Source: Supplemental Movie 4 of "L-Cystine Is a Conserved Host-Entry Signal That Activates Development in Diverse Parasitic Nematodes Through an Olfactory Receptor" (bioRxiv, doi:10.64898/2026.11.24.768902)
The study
The authors look for host cues that make arrested infective larvae of parasitic nematodes resume feeding and development, and for the receptors that sense them. Candidate receptors are expressed in Sf9 insect cells (Spodoptera frugiperda) by baculovirus and tested with possible ligands.

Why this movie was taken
It tests Sc-OR1, a putative olfactory-type GPCR from the insect parasite Steinernema carpocapsae. The text cites this movie for HA-tagged Sc-OR1 cells given L-cystine, by default 200 µM; the frames carry no labels, so receptor and treatment are taken from the text. Cells were infected for 24 h and loaded with the calcium indicator Fluo-4 AM (green, brighter when cytosolic calcium rises). Single field, live confocal imaging, one image per second for about 3 min; treatment was added 10–12 s after imaging began. Movies were made at 6 frames/s. No clock is printed and no scale is given.

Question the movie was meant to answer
Does the calcium signal in these cells change after the treatment is added, and if so when, in which cells and for how long?

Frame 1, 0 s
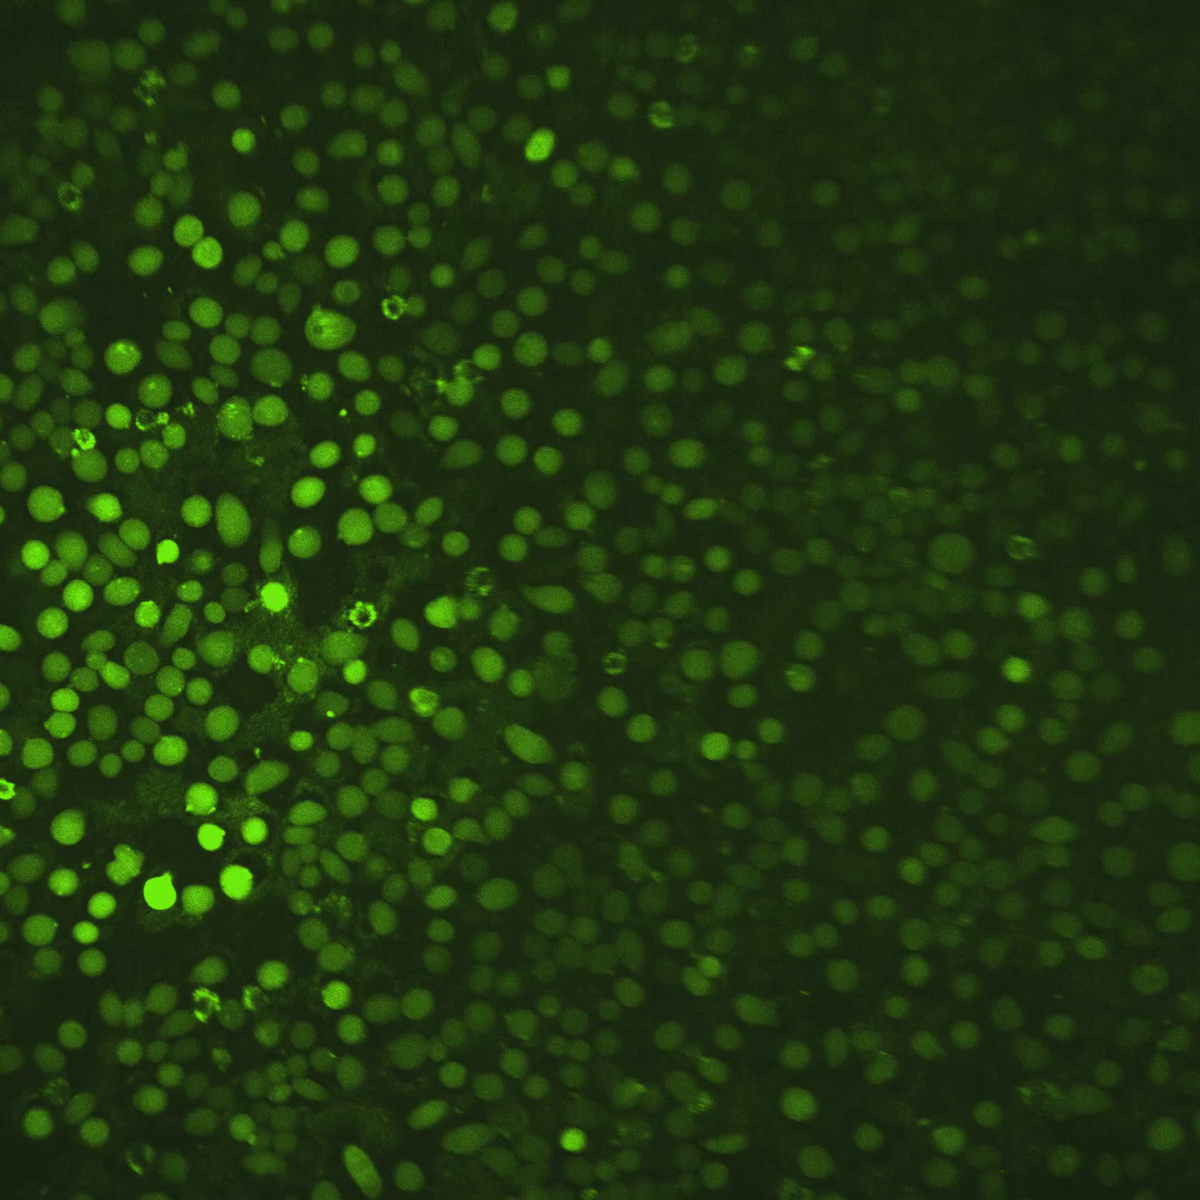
These Sf9 cells are insect ovarian cells serving as a test bed for Sc-OR1, which baculovirus infection should have them making by 24 h. Esterases inside living cells cleave Fluo-4 AM and trap the dye, which brightens on binding calcium. In resting cells generally, pumps hold cytosolic calcium near 100 nM by moving it out or into the ER. If L-cystine activates Sc-OR1 and the receptor couples to a Gq-type protein of the host cell, phospholipase C would make IP3, the ER would release calcium, and entry across the plasma membrane might prolong the rise. That coupling is the hypothesis, not something a single frame can show.

The cells are now at baseline, 10–12 s before treatment. Most are rounded or oval, intact, and filled with dim, fairly even dye, as expected of resting cells. A few shine far brighter; they may have high calcium, perhaps from damage or late infection, or simply more dye, which a single-wavelength indicator cannot separate. Scattered ragged rings with dark centres are probably dying cells or remnants. The broad fall in brightness across the field probably reflects uneven illumination, focus or loading, so each cell must be judged against its own baseline. Receptor expression is not visible here.

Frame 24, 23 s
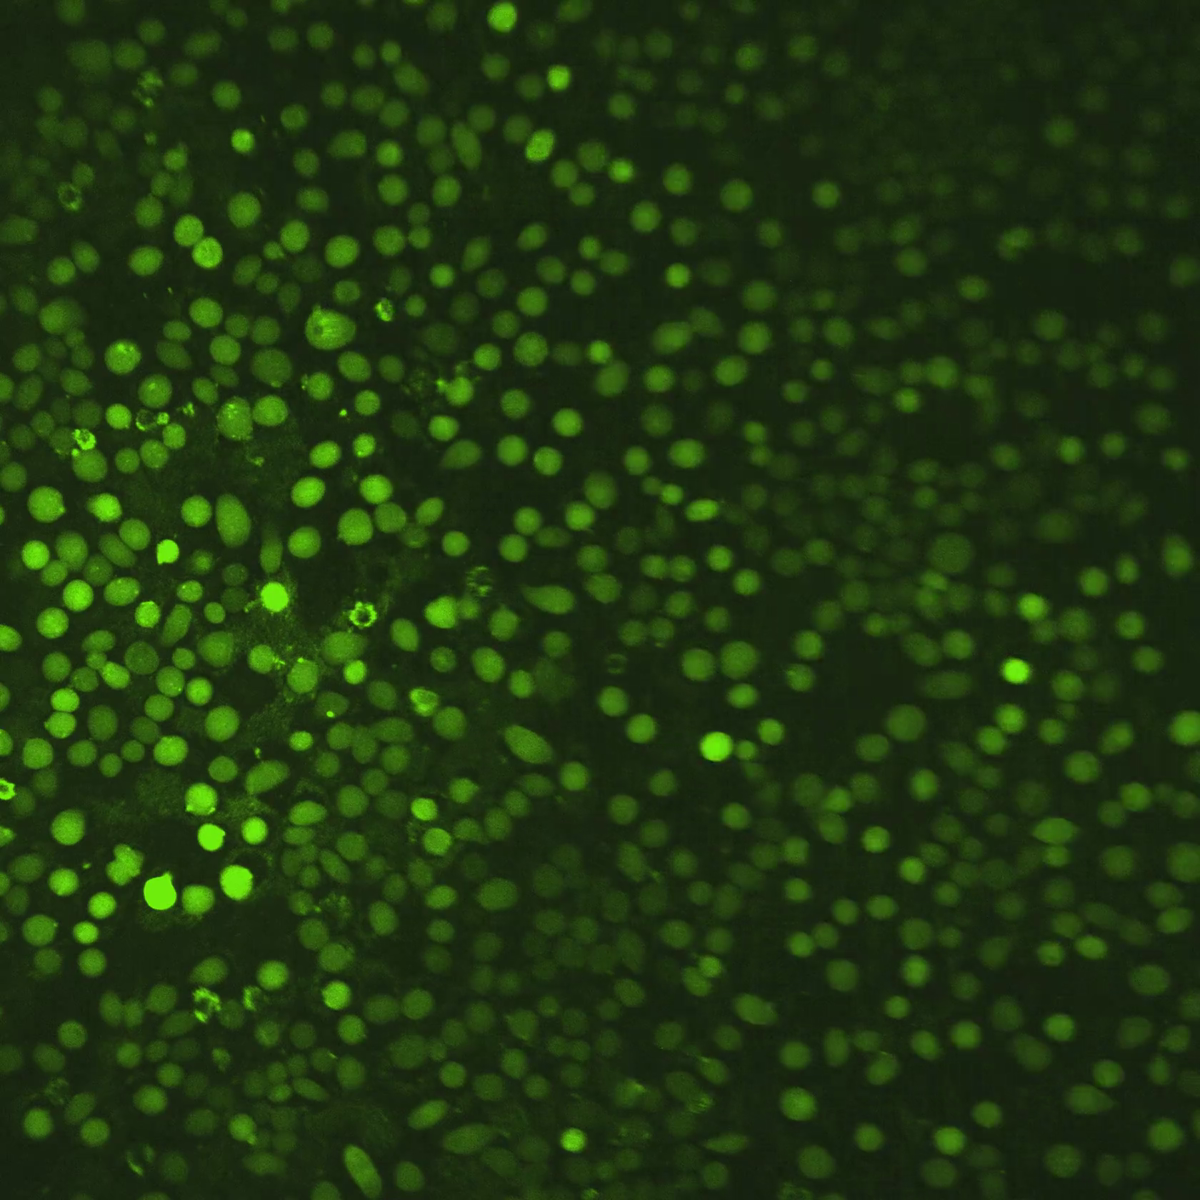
Cells on the initially dim side of the field are beginning to brighten, while most cells on the brighter side hold their baseline, so any calcium rise is regional so far. Fluo-4 stays nearly steady through 15 s, starts to lift in this region by about 17-19 s, and is clearly higher by 23 s, 11-13 s after the stated addition. Two cells that were already brighter than their neighbours gain most, and many others rise modestly.

The added solution is probably reaching this side first. The haze between cells begins to thin here at about 17 s, some two seconds before the typical cell starts to rise, and several ragged remnants fade where they lie. L-cystine acting through Sc-OR1 could release stored calcium with such a short delay, but flow could also open mechanosensitive channels. Calcium inside cells cannot explain darker gaps, so extracellular dye is probably being diluted or quenched, or the optical path has changed. A receptor-specific response is not yet established.

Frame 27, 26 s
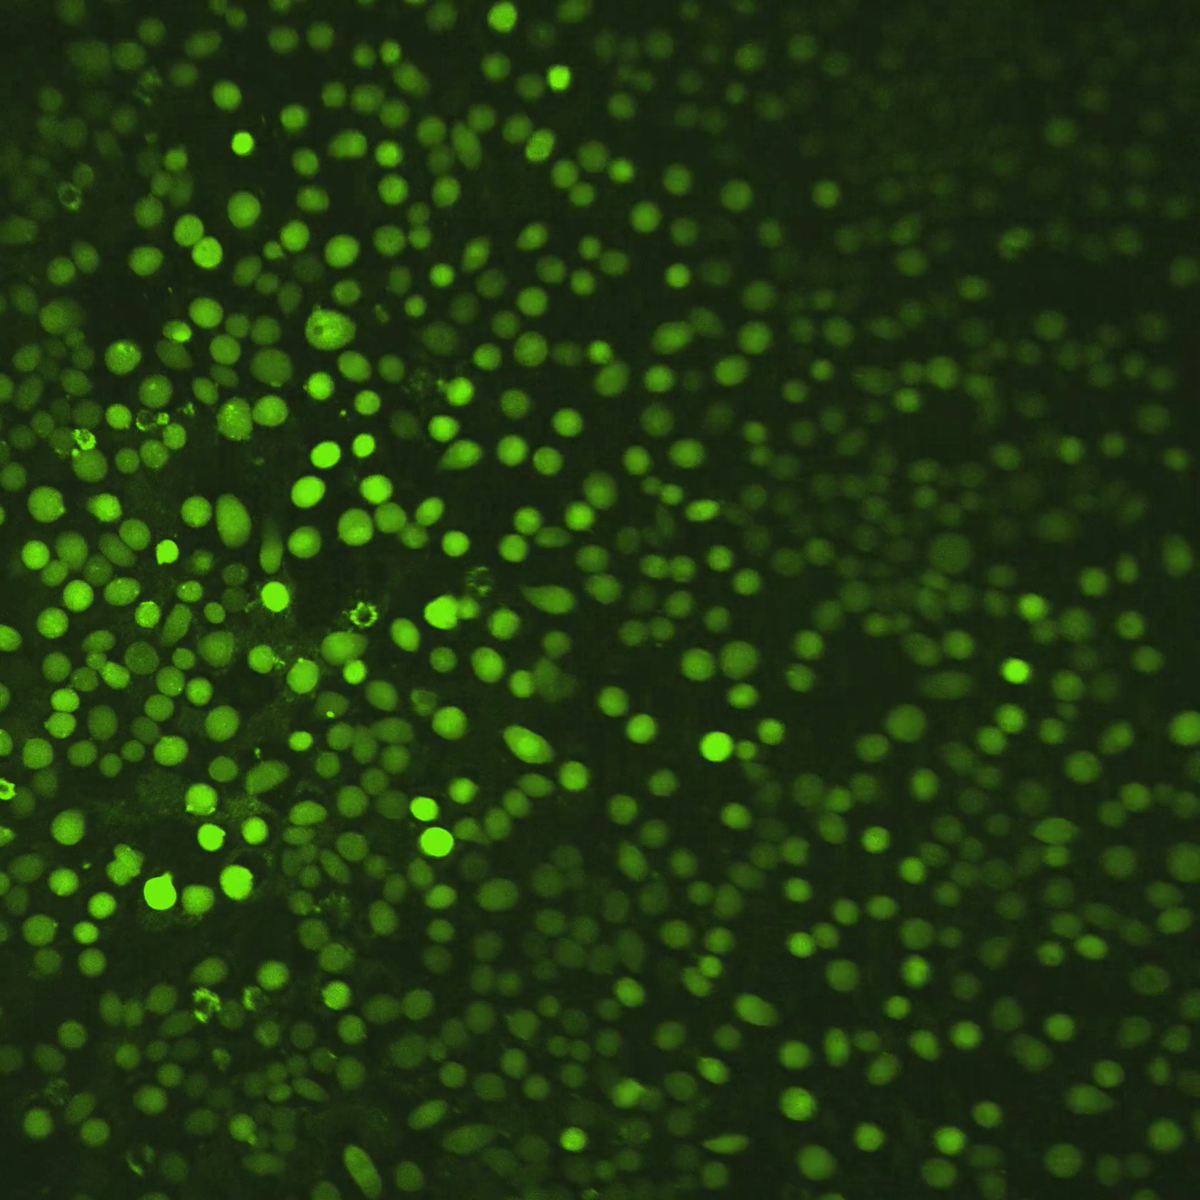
The calcium rise is now reaching cells on the initially brighter side of the field, so the response is probably spreading as a front. Cells in the border zone brighten over 1-3 s, while those farthest into the bright side still hold near baseline. The first region to respond stays elevated without a further clear rise, so its signal has lasted at least several seconds.

Two adjacent border cells jump between 24 and 26 s to near the top of the display range, while close neighbours barely change. Such cell-to-cell differences favour a real cytosolic calcium rise over a uniform optical shift; they could reflect unequal receptor expression, calcium stores or dye loading.

Ragged remnants fade and the gaps darken in this same zone, strengthening the view that arriving solution sets the timing. L-cystine acting on Sc-OR1 fits, but so do flow-triggered calcium entry and, less likely, a messenger passed between cells. Small shifts in shape and focus may add to some jumps.

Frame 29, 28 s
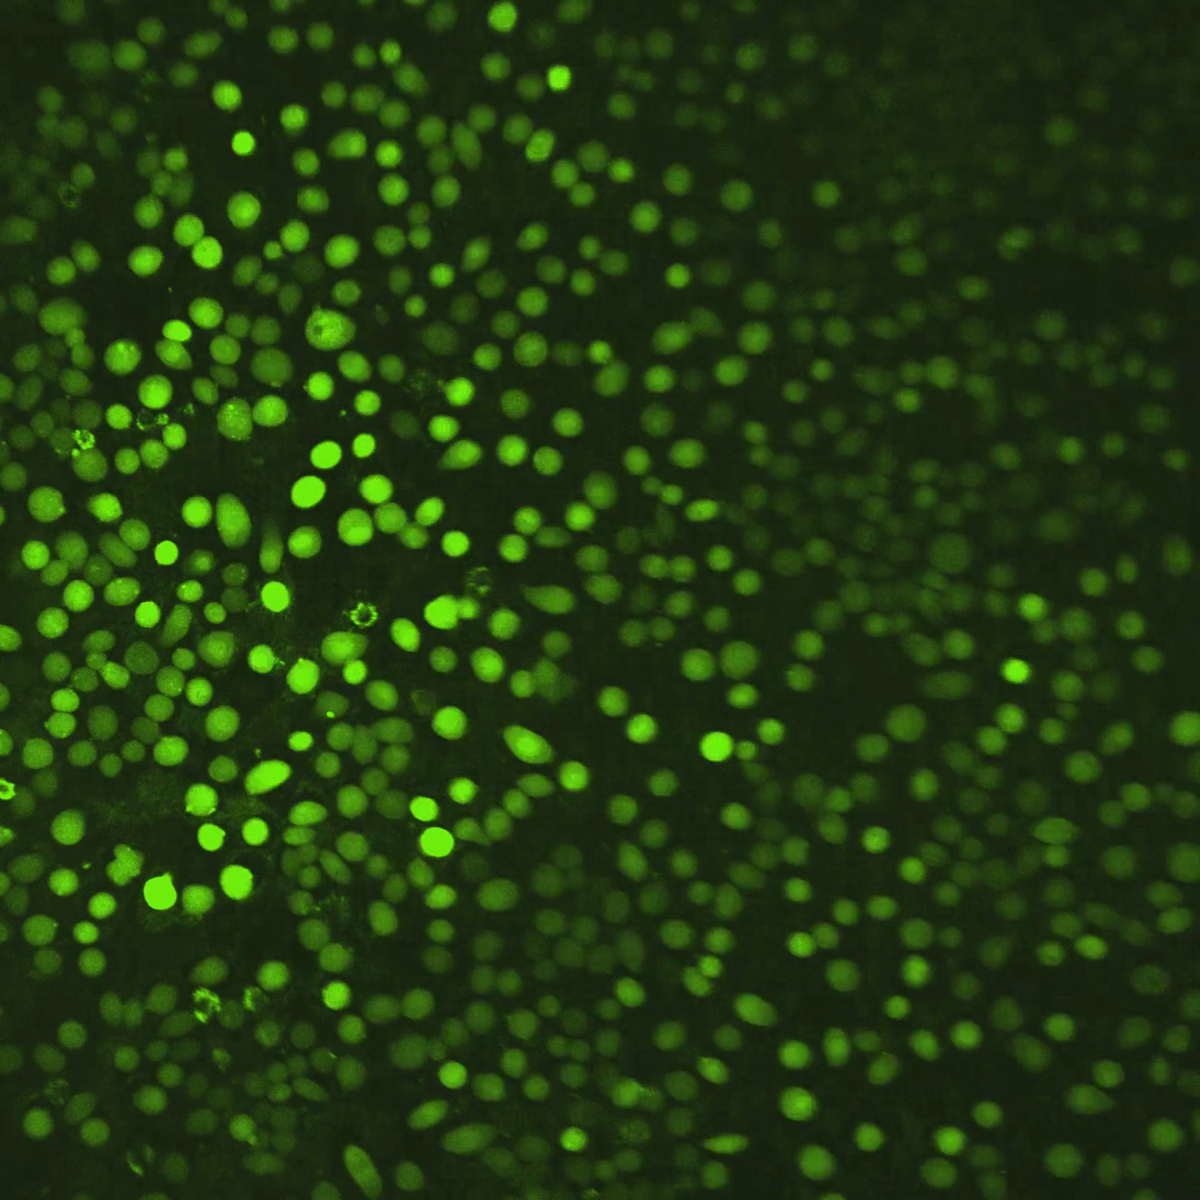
The calcium front is still advancing into the initially brighter side, and there it recruits cells one by one rather than lifting the whole area together. One cell brightens by 27 s and holds, while a neighbour climbs in steps through 28 s. An elongated cell farther along is level to 26 s, makes about a third of its rise by 27 s and most of it by 28 s, along its whole length, with little change in the cells beside it. A lone cell well away from these also switches on.

Such steep, cell-wide climbs could reflect a threshold: in other cells, calcium sensitises IP3 receptors on the ER, so a slow trickle can become rapid release. Sudden channel opening at the plasma membrane would look similar. They are a minority, however; most cells climb over several seconds, as a gradually rising stimulus would also produce. Uneven timing among neighbours makes a messenger passed directly between cells less likely.

The first region to respond remains elevated and nearly flat, so calcium is not yet being cleared visibly. Haze and remnants keep thinning near the newly bright cells, so flow and L-cystine still arrive together and cannot be separated.

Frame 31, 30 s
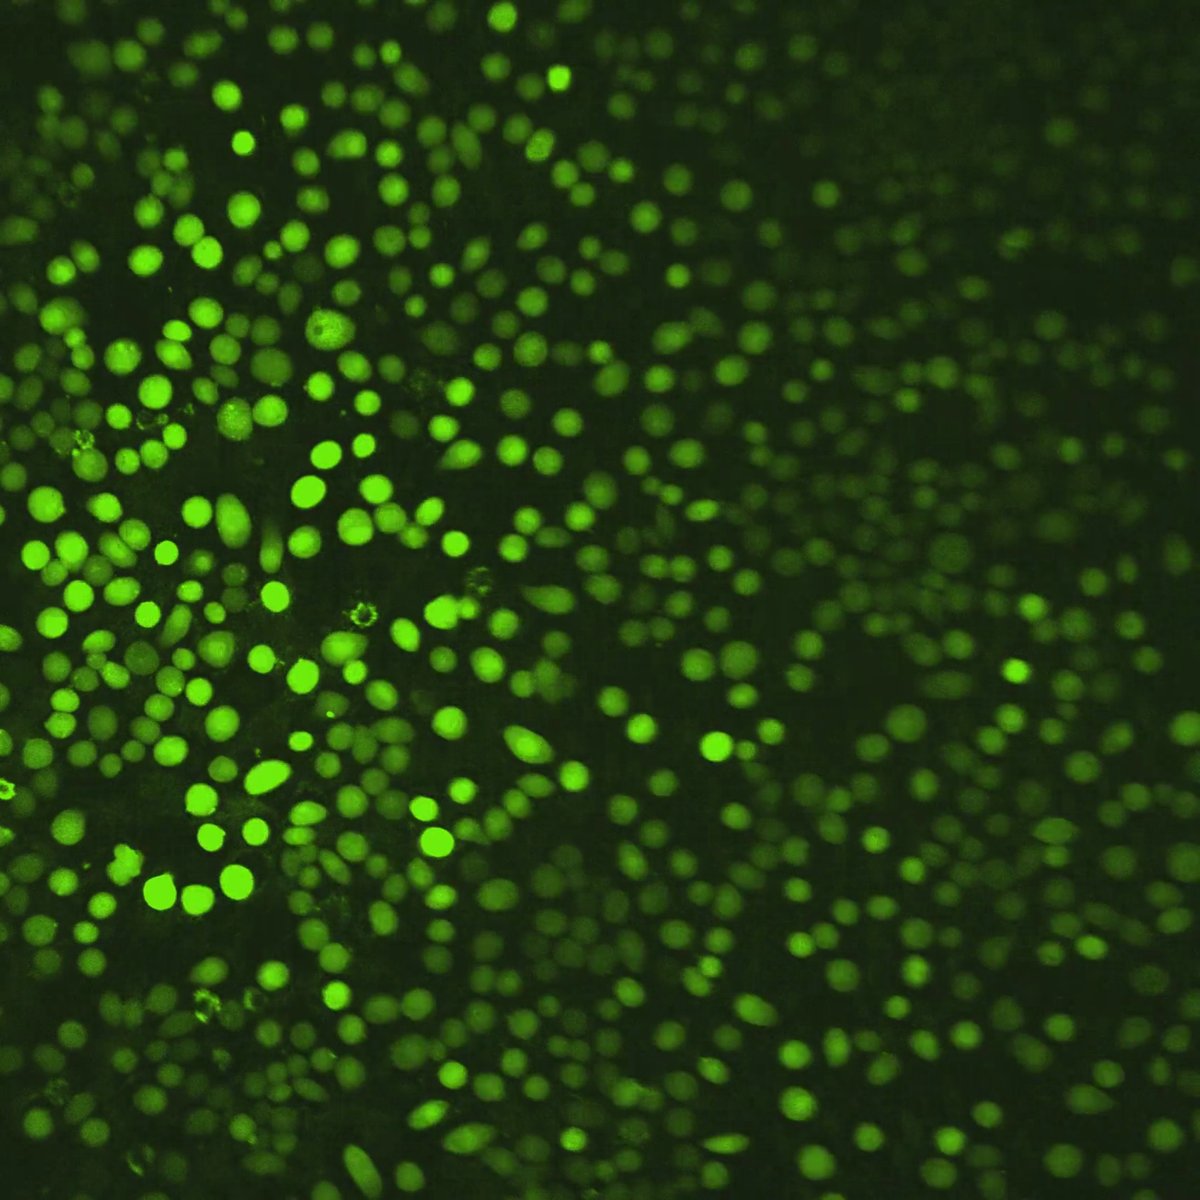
The calcium rise has now reached cells at the far edge of the initially bright side, about 18-20 s after the stated addition, while the first region to respond remains elevated and nearly flat. A cell between two bright neighbours climbs through 29 s to near the top of the display range at 30 s, and one of those neighbours also brightens further. In a cluster at the far edge, several cells rise together over the same two seconds.

Other cells in that cluster and just beyond it stay dim, although solution has presumably reached them too. They may have little receptor, small calcium stores or a longer delay, so they cannot yet be called non-responders. Most climbs take several seconds, so abrupt switching is the exception rather than the rule.

Remnants near the far-edge cells fade again, so solution arrival still best explains the order, and Sc-OR1 activation remains inseparable from a flow effect.

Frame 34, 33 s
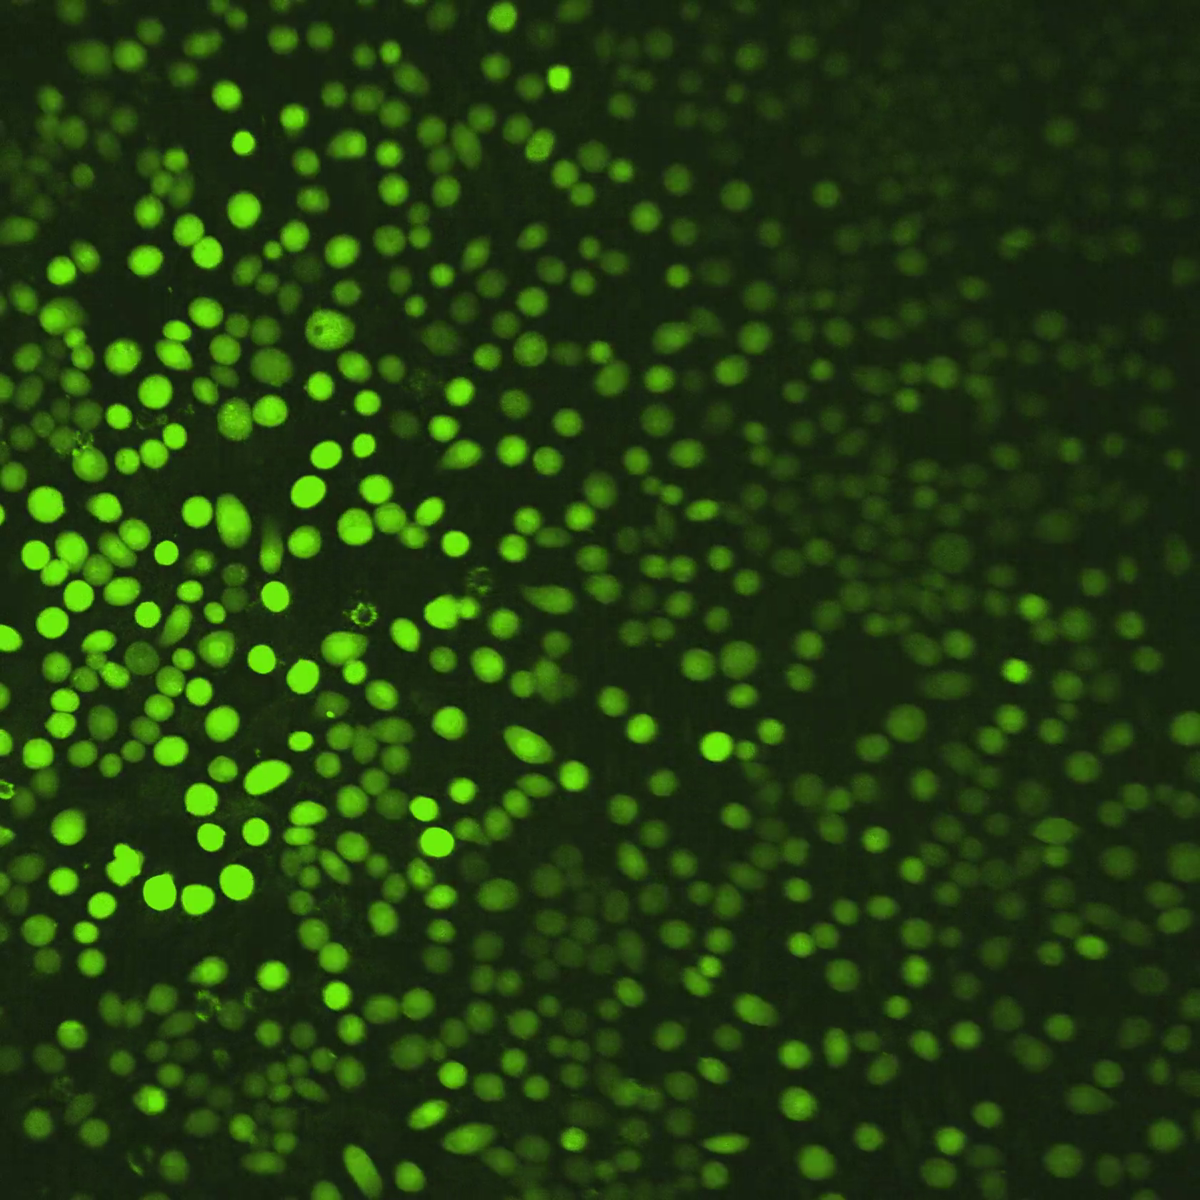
The calcium rise is filling in the last stretch of the initially bright side, as cells at its far edge that were dim at 30 s now join. This supports delay rather than lack of response for at least those cells. A lobed cell, or tight clump, climbs over about two seconds to near the top of the display range, and a large grainy cell nearby rises more gradually. Two cells farther toward the corner stay almost level through 32 s, then jump by 33 s. Their dim neighbours hardly change, again suggesting that each cell responds on its own schedule.

Most cells that responded first still hold over nine-tenths of their rise, but the very earliest are beginning to slip, so removal may be starting to outpace calcium entry or release there while the far edge is still climbing. Display saturation affects few cells and can hide little of this.

A ragged remnant near the late responders also fades in place, so dye dilution or a focus change may explain such losses. Timing still follows solution arrival, leaving Sc-OR1's role open.

